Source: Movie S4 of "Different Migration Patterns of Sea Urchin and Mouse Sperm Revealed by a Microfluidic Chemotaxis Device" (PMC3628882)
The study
The authors use a microfluidic device with three parallel channels in agarose gel to expose sperm of sea urchin (Arbacia punctulata) and mouse to gradients of putative chemoattractants, and track individual cells to measure speed, velocity along the gradient and persistence length.

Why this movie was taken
It is the mouse sperm test condition. Ejaculated sperm from CD-1 mice, flushed from the uteri of mated females and incubated 2 h in capacitation medium, were loaded in the center channel at 10×10^6/ml, at 37°C. Progesterone (250 µM) was pumped through the source channel and medium through the sink channel, starting at time 0; progesterone diffuses from left to right across the view. Brightfield, single panel, no fluorescent marker. The image is 400 µm × 200 µm (channel width 400 µm). Played in real time at 25 fps, about 19 s. No clock or scale bar is visible in the supplied frames. A separate movie shows mouse sperm without progesterone.

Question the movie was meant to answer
How do mouse sperm swim and distribute in the channel while a progesterone gradient is forming, and is there any directional bias relative to it?

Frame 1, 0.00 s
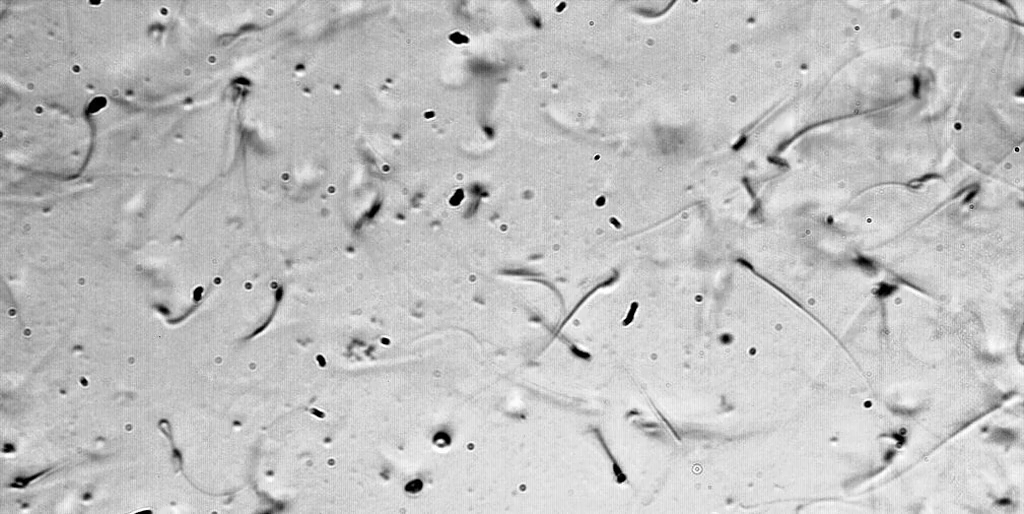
The system is a population of mouse sperm, each made of a hook-shaped head carrying DNA and acrosome, a mitochondria-packed midpiece, and a long flagellum whose dynein-driven bending pushes the cell forward. During capacitation, bicarbonate raises cAMP and PKA activity, membrane cholesterol is lost and the cytoplasm becomes more alkaline. Calcium entry through CatSper then supports deep, asymmetric hyperactivated bends. In human sperm, progesterone activates CatSper at nanomolar doses, but it is reported not to activate CatSper in mouse sperm (PMC9019019), so 250 µM is a strong test. The source lies to the left, so attraction should appear as a net leftward drift beyond random swimming. Diffusion across 400 µm takes minutes, and brightfield frames cannot show how far the gradient has formed, so the dose each cell meets is unknown.

At this moment the sperm lie throughout the channel and at several depths, with heads pointing in many directions and no obvious common alignment. Flagella range from nearly straight to strongly curved, and one near the lower left appears folded close to its head; this fits varied beat phases, perhaps some hyperactivation, but a still cannot prove motility. More sperm are discernible in the half away from the source, which could reflect loading or focus. Small round particles, probably uterine debris, lie among them.

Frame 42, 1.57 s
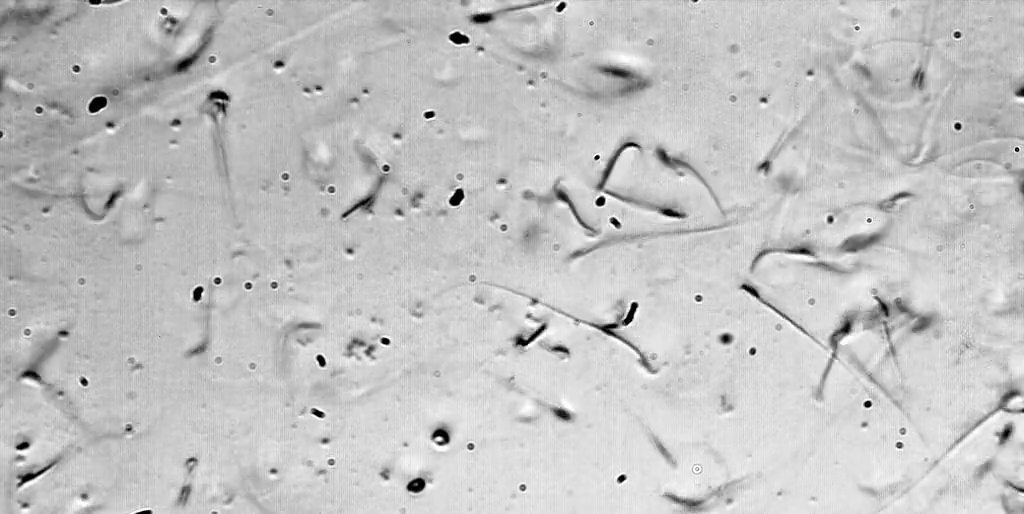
The sperm population is now clearly motile: many cells change place and flagellar shape within a fraction of a second, while the small particles among them stay almost fixed. Bulk flow is therefore not carrying the cells; dynein-driven beating is. Near the middle and toward the far side from the source, several flagella pass through deep bends, and some swimmers sharpen or blur as they change depth. Such large bends fit hyperactivation, probably CatSper-dependent after capacitation, but without the no-progesterone movie they cannot be credited to progesterone.

Other sperm gain little ground. One nearly straight cell right of centre shifts its head about 10 µm, mostly across the gradient, and the upper-left cell shifts about 10 µm, mainly toward the source, so both are probably loosely adhered or weakly motile. The folded cell at lower left keeps its loop while it creeps about 17 µm, mostly across the gradient, which makes a persistent flagellar bend likelier than the hyperactivation I suggested.

Headings remain mixed, with no shared drift toward the source, though 1.6 s is too short to rule out a weak bias.

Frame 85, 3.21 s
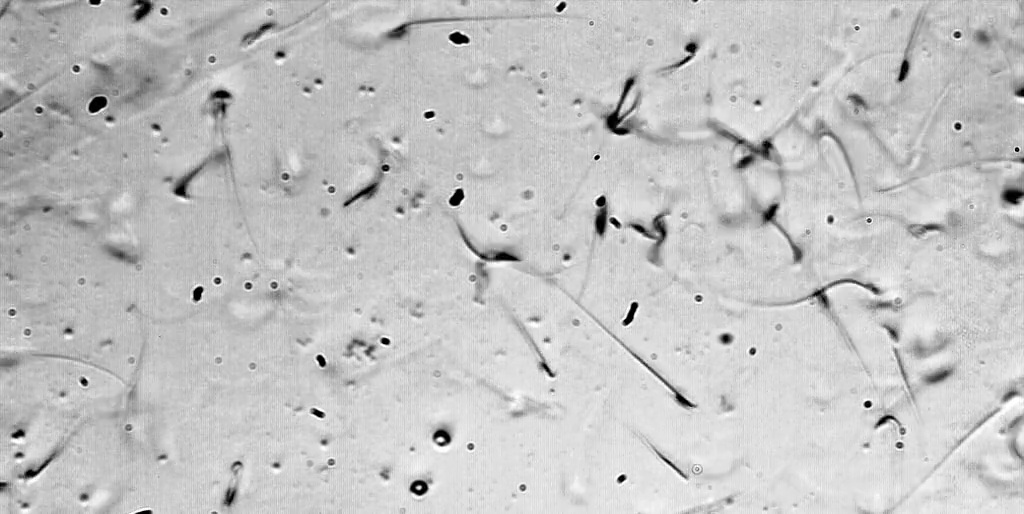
The population is splitting into progressive swimmers, vigorous cells that gain little ground, and cells that hardly move. One swimmer right of centre, if followed correctly, carries its head roughly 70 µm away from the source in about 1.4 s (about 50 µm/s), although its flagellum passes through deep hooks and arcs on the way. The long-tailed cell near the middle moves the same way at only about 12 µm/s, alternately curving and straightening. Other cells in the source-side half and right of centre coil into tight arcs within a few tenths of a second. This fits hyperactivation, in which large asymmetric bends cost straight-line progress without always stopping it.

The straight cell right of centre has left its place by 2.4 s, so its hold was temporary. The folded cell creeps another 17 µm, now directly away from the source and still folded. The upper-left cell keeps its head within a few micrometres while another sperm crosses its flagellum.

These few tracks do not support strong attraction to progesterone, but they are too few and short to exclude a weak bias or establish repulsion.

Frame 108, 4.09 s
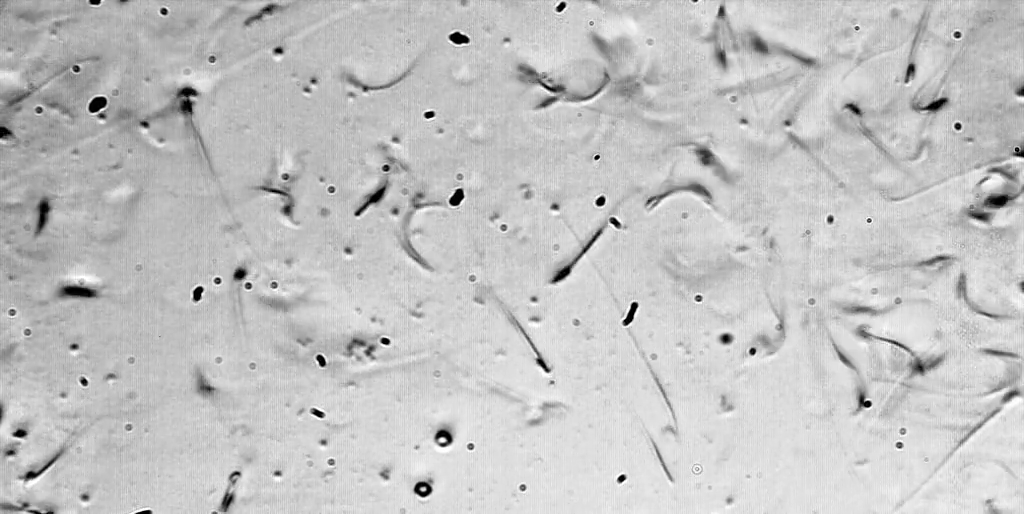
The sperm are mainly turning and reshaping rather than drifting together, as expected when large flagellar bends redirect thrust from one beat to the next. Right of centre, crowded cells go from tight hooks to nearly straight within about 0.15 s. By 4.09 s one has its head pointing toward the source, while neighbours remain arched. Such fast recoil fits hyperactivation, though turns out of the focal plane can exaggerate bending.

The long-tailed cell near the middle has stopped moving away from the source and swings to a steeper heading, with its head displaced only about 12 µm. Heading and progress can therefore change within a second, so brief tracks are poor evidence for chemotaxis.

The upper-left cell is held only loosely: its head moves about 13 µm toward the source. Another sperm sweeps along its flagellum meanwhile, so it may be pushed, pulled or weakly self-propelled. The folded cell hardly moves. Opposing small movements and mixed headings still show no common response to progesterone.

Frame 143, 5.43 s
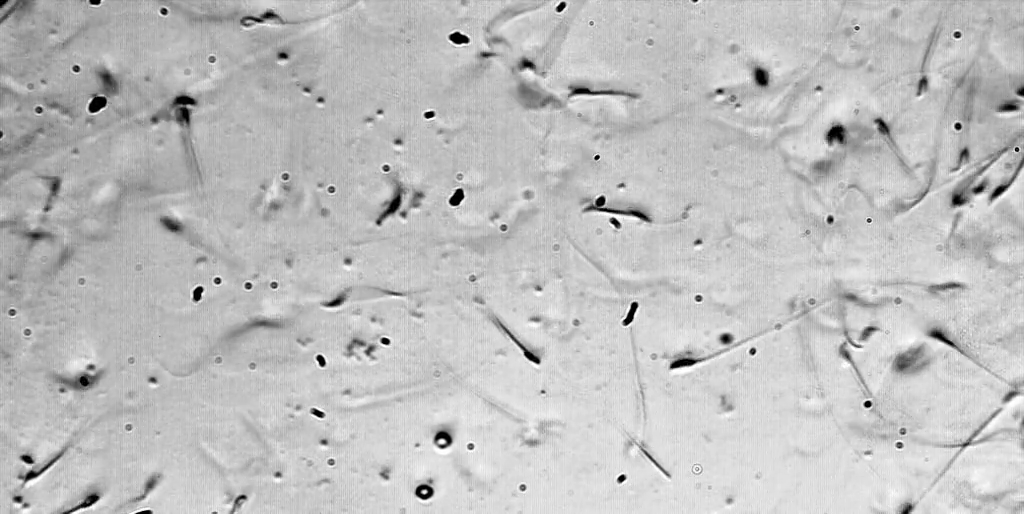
Some sperm now make sustained runs toward the progesterone source, which the earlier short tracks did not show. One cell right of centre, followed from 4.55 s, carries its head about 95 µm toward the source in 0.9 s, just over 100 µm/s, and ends with its flagellum trailing in a shallow curve. On the way its front swings repeatedly from along its path to nearly square across it within a few frames. A second cell near the middle covers about 45 µm the same way, roughly half as fast. The faster run is therefore not made by gentle beating: large swings to both sides probably cancel sideways, so that much of the dynein-driven thrust still becomes forward travel.

These runs do not establish attraction: each cell may simply keep the heading it already had, and at 4.74 s another sperm points directly away from the source. Elsewhere sperm curl, unfold and cross one another without a shared heading.

The upper-left cell again holds its head within a few micrometres while its flagellum swings, consistent with loose attachment, and the folded cell creeps about 8 µm across the gradient. The population therefore remains mixed in motility.

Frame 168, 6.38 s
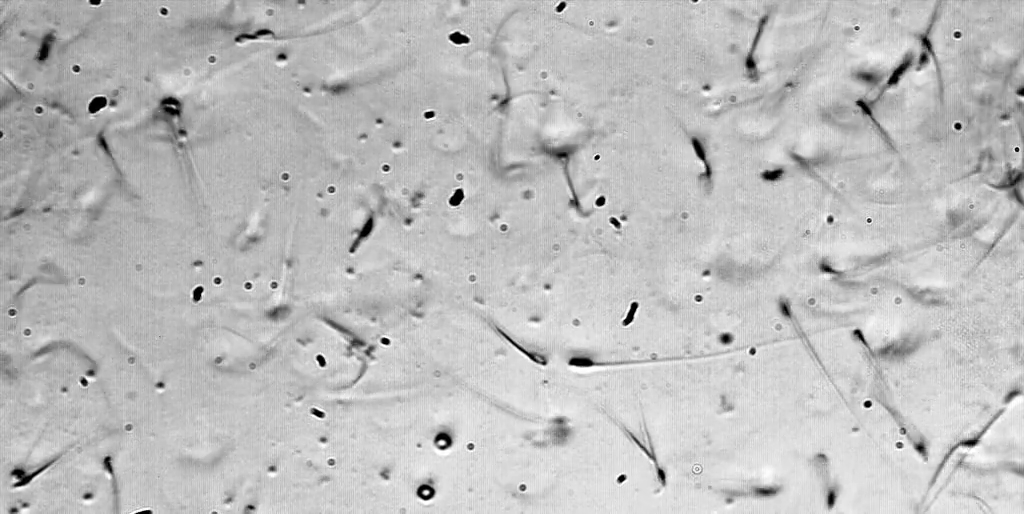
The runs toward the progesterone source do not persist as a shared drift. The fast swimmer right of centre carries its head about 36 µm closer to the source by 6.08 s, roughly 55 µm/s and half its earlier speed, then advances only a few micrometres. Its flagellum is now long and almost straight, barely changing shape, so thrust has probably fallen. Its head has stopped just short of a nearly immobile sperm, so contact or adhesion is possible too, and a progesterone-triggered arrest cannot be inferred.

Meanwhile another cell above centre, if followed correctly, travels about 35 µm away from the source in 0.8 s, hooks its flagellum and swings across the channel. Among the crowded sperm farthest from the source, one probably makes a short run toward it at about 110 µm/s, while neighbours coil and reorient. Runs in both directions, broken by stalls and turns, fit locally changing flagellar thrust better than strong attraction, though a weak bias remains possible.

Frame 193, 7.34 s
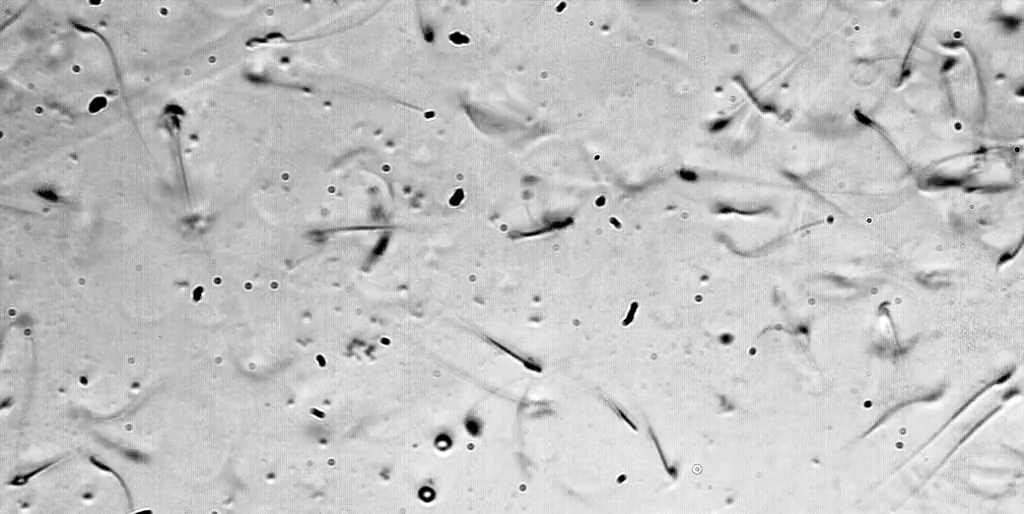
The stalled swimmer near the middle resumes its run toward the source, so its stop looks more like a temporary obstruction than a progesterone-triggered arrest. A third sperm arches and loops between it and the nearly immobile sperm by 6.77 s, then shifts aside. The swimmer next pushes up against the immobile head, recoils about 10 µm, bends its front sharply across the gradient by 7.00 s and slips past beneath that head. Its head then gains about 30 µm toward the source by 7.19 s, near 150 µm/s. The bend probably supplied the turn that freed it, one function proposed for hyperactivation in the oviduct (PMC9019019), but a shove from the third sperm is also possible.

Farther from the source, another sperm reverses its flagellar curvature within about 0.15 s while probably working toward the source.

The upper-left cell and one at upper right keep their heads almost fixed while neighbours brush or curl past, consistent with attachment. The folded cell has passed out of view at the lower edge. Contact thus adds to the variation in tracks, and a common drift remains absent.

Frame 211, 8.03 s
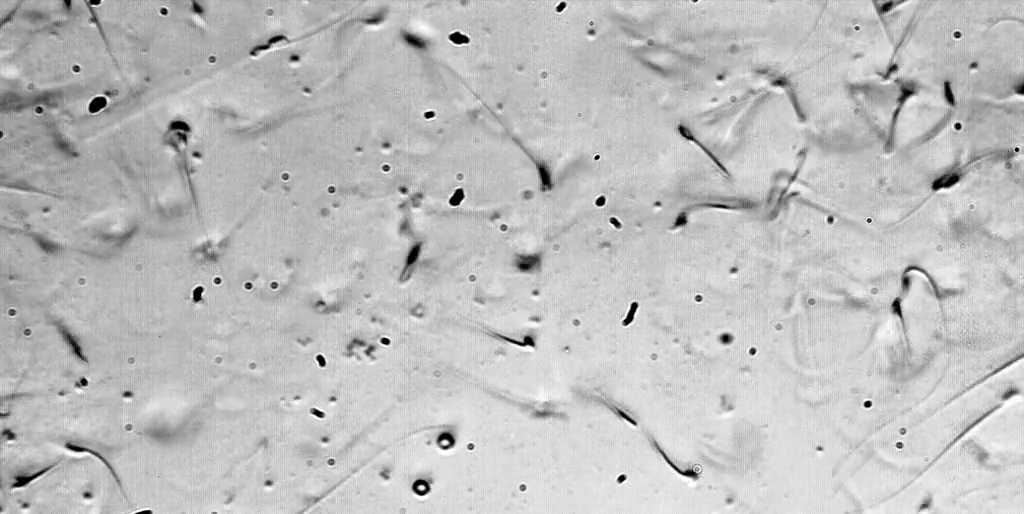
Tethered sperm are still making force without travelling, while free sperm cross tens of micrometres. Near the upper right, one cell stays within about 10 µm of its place while its visible front part swings through a large angle, from pointing toward the source to pointing away. This fits a beating flagellum held at a sticking point. Near the channel's far side, another cell closes into a tight loop and reopens by 8.03 s with little net travel.

In the lower half, the swimmer that has just slipped past the immobile sperm, if followed correctly, keeps running obliquely toward the source and out of view at roughly 120 µm/s, so the obstruction cost it only a brief delay. Above centre, another goes from tight arcs to almost straight within about 0.2 s, its head pointing away from the source. The slow swimmer at lower centre gains only about 8 µm, also away.

The upper-left cell creeps about 7 µm, mainly across the gradient, so its attachment is loose. Adhesion and beat shape still explain these paths better than a shared response to progesterone.

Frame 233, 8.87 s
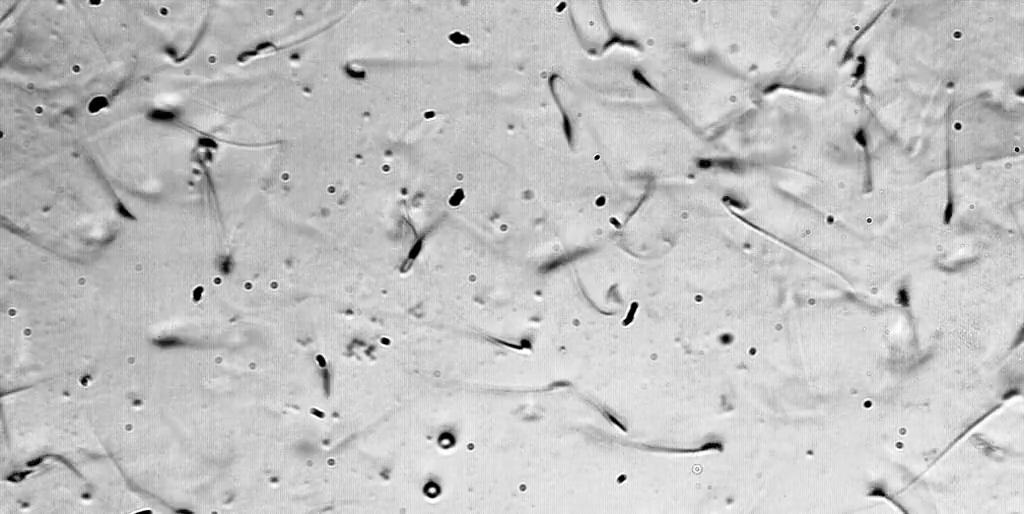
Sperm continue to swim both up and down the gradient, and collisions and attachment still shape their tracks. Right of centre, one cell advances about 15 µm toward the source between 8.72 and 8.87 s (about 100 µm/s), with a hairpin bend at its leading end and an almost straight flagellum behind. In the source-side half, another probably swims about 25 µm obliquely away in 0.27 s. The slow lower-centre swimmer gains about 10 µm away from the source, its head yawing as the flagellum beats, while a neighbour it overlapped stays nearly still.

Near the far side, a cell opens from a tight loop at 8.18 s to almost straight by 8.87 s. Its head hardly shifts until the last step, so this bending yields little travel, as expected for hyperactivation or tethering.

The upper-left cell moves about 11 µm away from the source as others pass close by. Having earlier shifted the opposite way, it is probably being jostled, not following progesterone.

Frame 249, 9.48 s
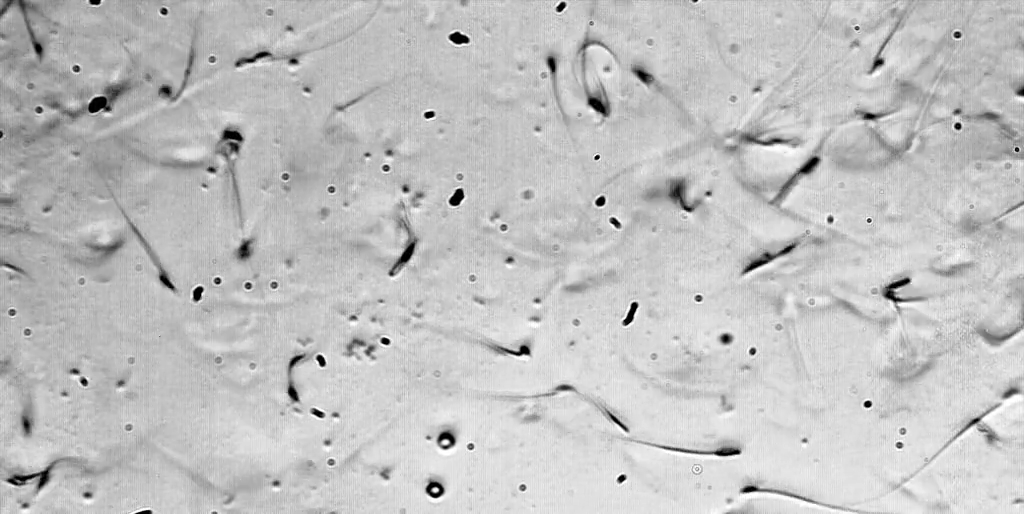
Single sperm keep changing course faster than a gradient response could be read, and travel remains mixed. The sperm right of centre that was leading with a hairpin bend, if followed correctly, turns back: its front part shifts about 20 µm away from the source by 9.06 s, then pivots within several micrometres. The hairpin was therefore probably a turn, a deep asymmetric bend redirecting thrust, as in hyperactivation. Beside debris in the lower source-side half, another sperm curls into an arc with little net travel.

Along the lower edge, one swimmer probably covers 50 µm toward the source at about 80 µm/s. In the upper source-side half, another moves obliquely away and across the gradient at about 50 µm/s, alternately bending and straightening. The lower-centre sperm keeps its slow pace away, at about 12 µm/s.

The upper-left cell moves another 10 µm away from the source, so weak propulsion or towing by a neighbour now seems likelier than the random jostling I proposed. Progesterone still draws no visible common drift.

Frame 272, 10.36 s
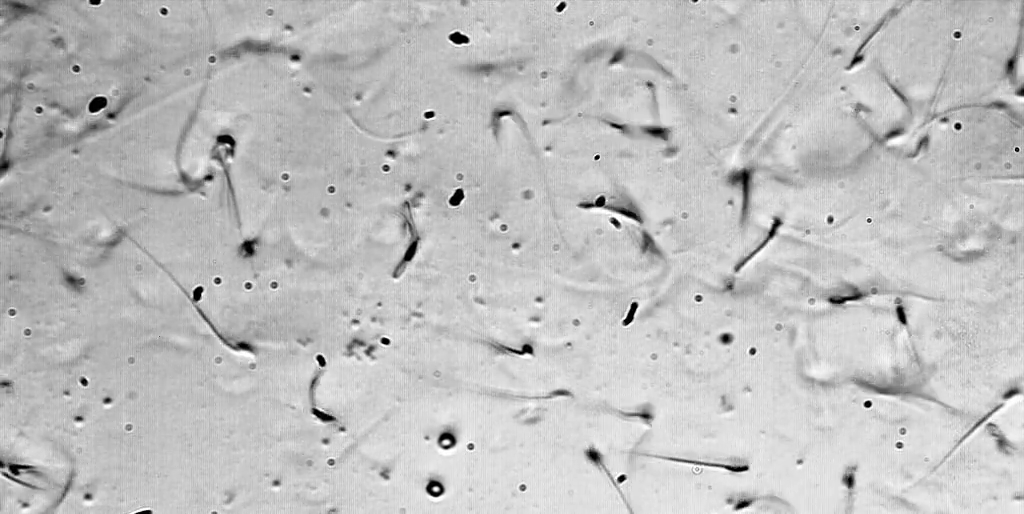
Sperm that gain ground and sperm that only beat in place are both active within the same stretch of gradient, so local progesterone concentration alone does not set how a cell moves. In the source-side half, the oblique swimmer, if it is the one noted earlier, carries its head another 40 µm away from the source and across the gradient, about 45 µm/s, with fairly shallow bends. Nearby, the sperm beside debris repeatedly folds and reopens but shifts only about 10-15 µm, as expected if hyperactivated bends cancel one another or the cell is tethered.

Along the lower edge, another sperm gains about 20 µm toward the source between 9.94 and 10.36 s. Near the far side, a cell hooks, straightens and refolds within roughly 10 µm, probably held at a sticking point. In the crowd right of centre, one sperm goes from straight to tightly folded to arched within 0.3 s. Several cells in the source-side half stay nearly fixed. Opposing travel and absent common drift still argue against strong attraction.

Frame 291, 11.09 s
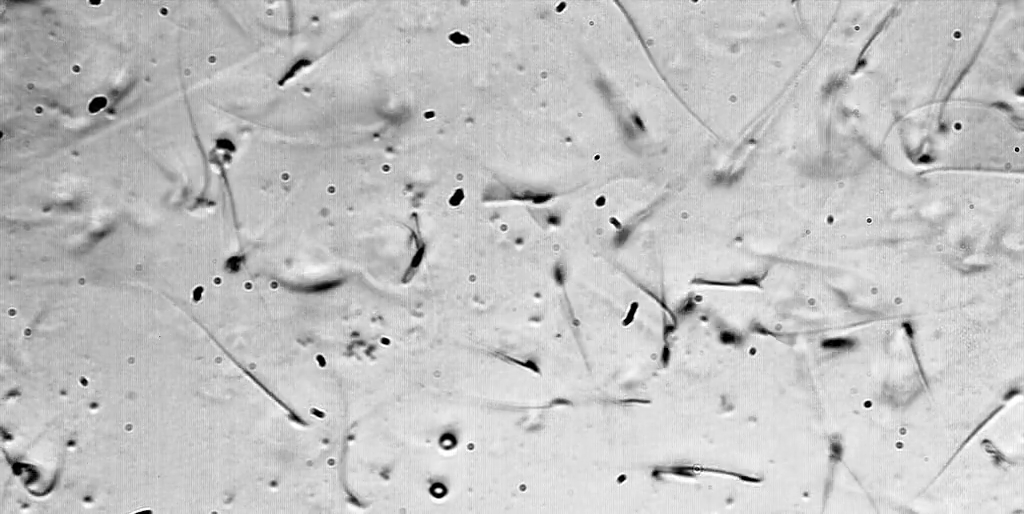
Hyperactivation-like bending now appears to reorient one sperm and precede a run, so bends that seemed to gain nothing can still change where a cell goes. The sperm beside debris in the source-side half closes into a tight U by 10.59 s, then unfolds and carries its front about 35 µm across the gradient by 11.09 s, which corrects my suggestion that it might be tethered. Strong CatSper-dependent calcium entry probably underlies such bends, but progesterone's role is untested here.

Nearby, the oblique swimmer keeps its shallow beat and travels another 34 µm away from the source and across the gradient, a steady 45 µm/s. Near the middle, another sperm, if followed correctly, moves about 30 µm toward the source from 10.59 to 11.09 s.

Right of centre, a cell swings its stiff front part, probably head plus midpiece, through roughly 50° while shifting only about 14 µm. The upper-left cell remains loosely attached. Sperm therefore steer individually, again without a common drift toward progesterone.

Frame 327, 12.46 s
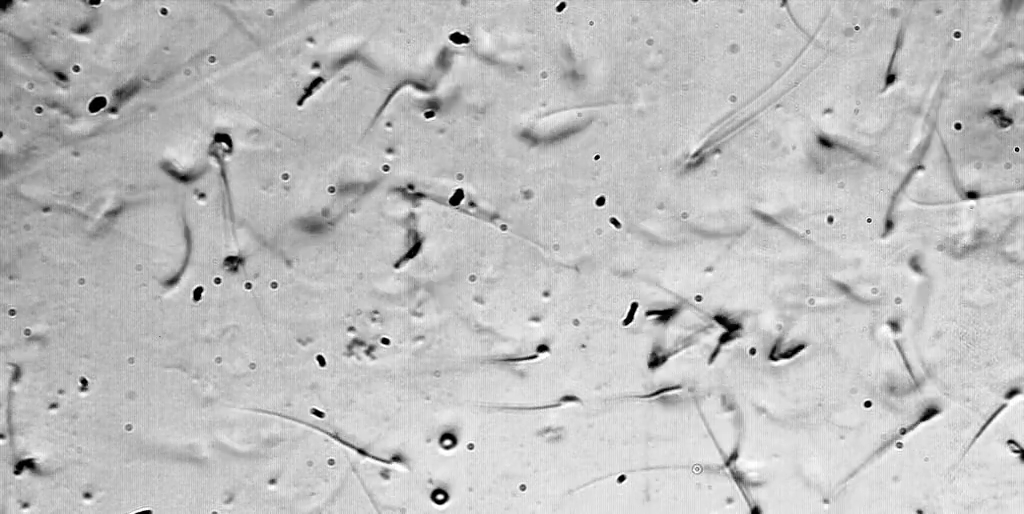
Deep flagellar bending still dominates where sperm are crowded, and little of it becomes travel. Right of centre, several cells pass through hairpins, stretch into an almost continuous arched line at 12.23 s, then appear as sharp Vs and short straight pieces by 12.46 s, all within roughly the same 60 µm. This fits hyperactivation with contact or sticking, though overlap makes individual tracks uncertain.

In the source-side half, the oblique swimmer slows from about 45 to 30 µm/s, pausing early, then turns more directly away from the source, so its pace was not as fixed as I implied. Beside the loosely attached upper-left cell, another sperm, if followed correctly, moves about 30 µm across the gradient from 11.55 to 12.00 s, then nearly stalls.

Two lower-centre sperm shift only about 7 µm. Upper right of centre, two nearly parallel flagella creep about 10 µm toward the source, perhaps paired sperm. Runs, stalls and turns remain individual, with no common response to progesterone.

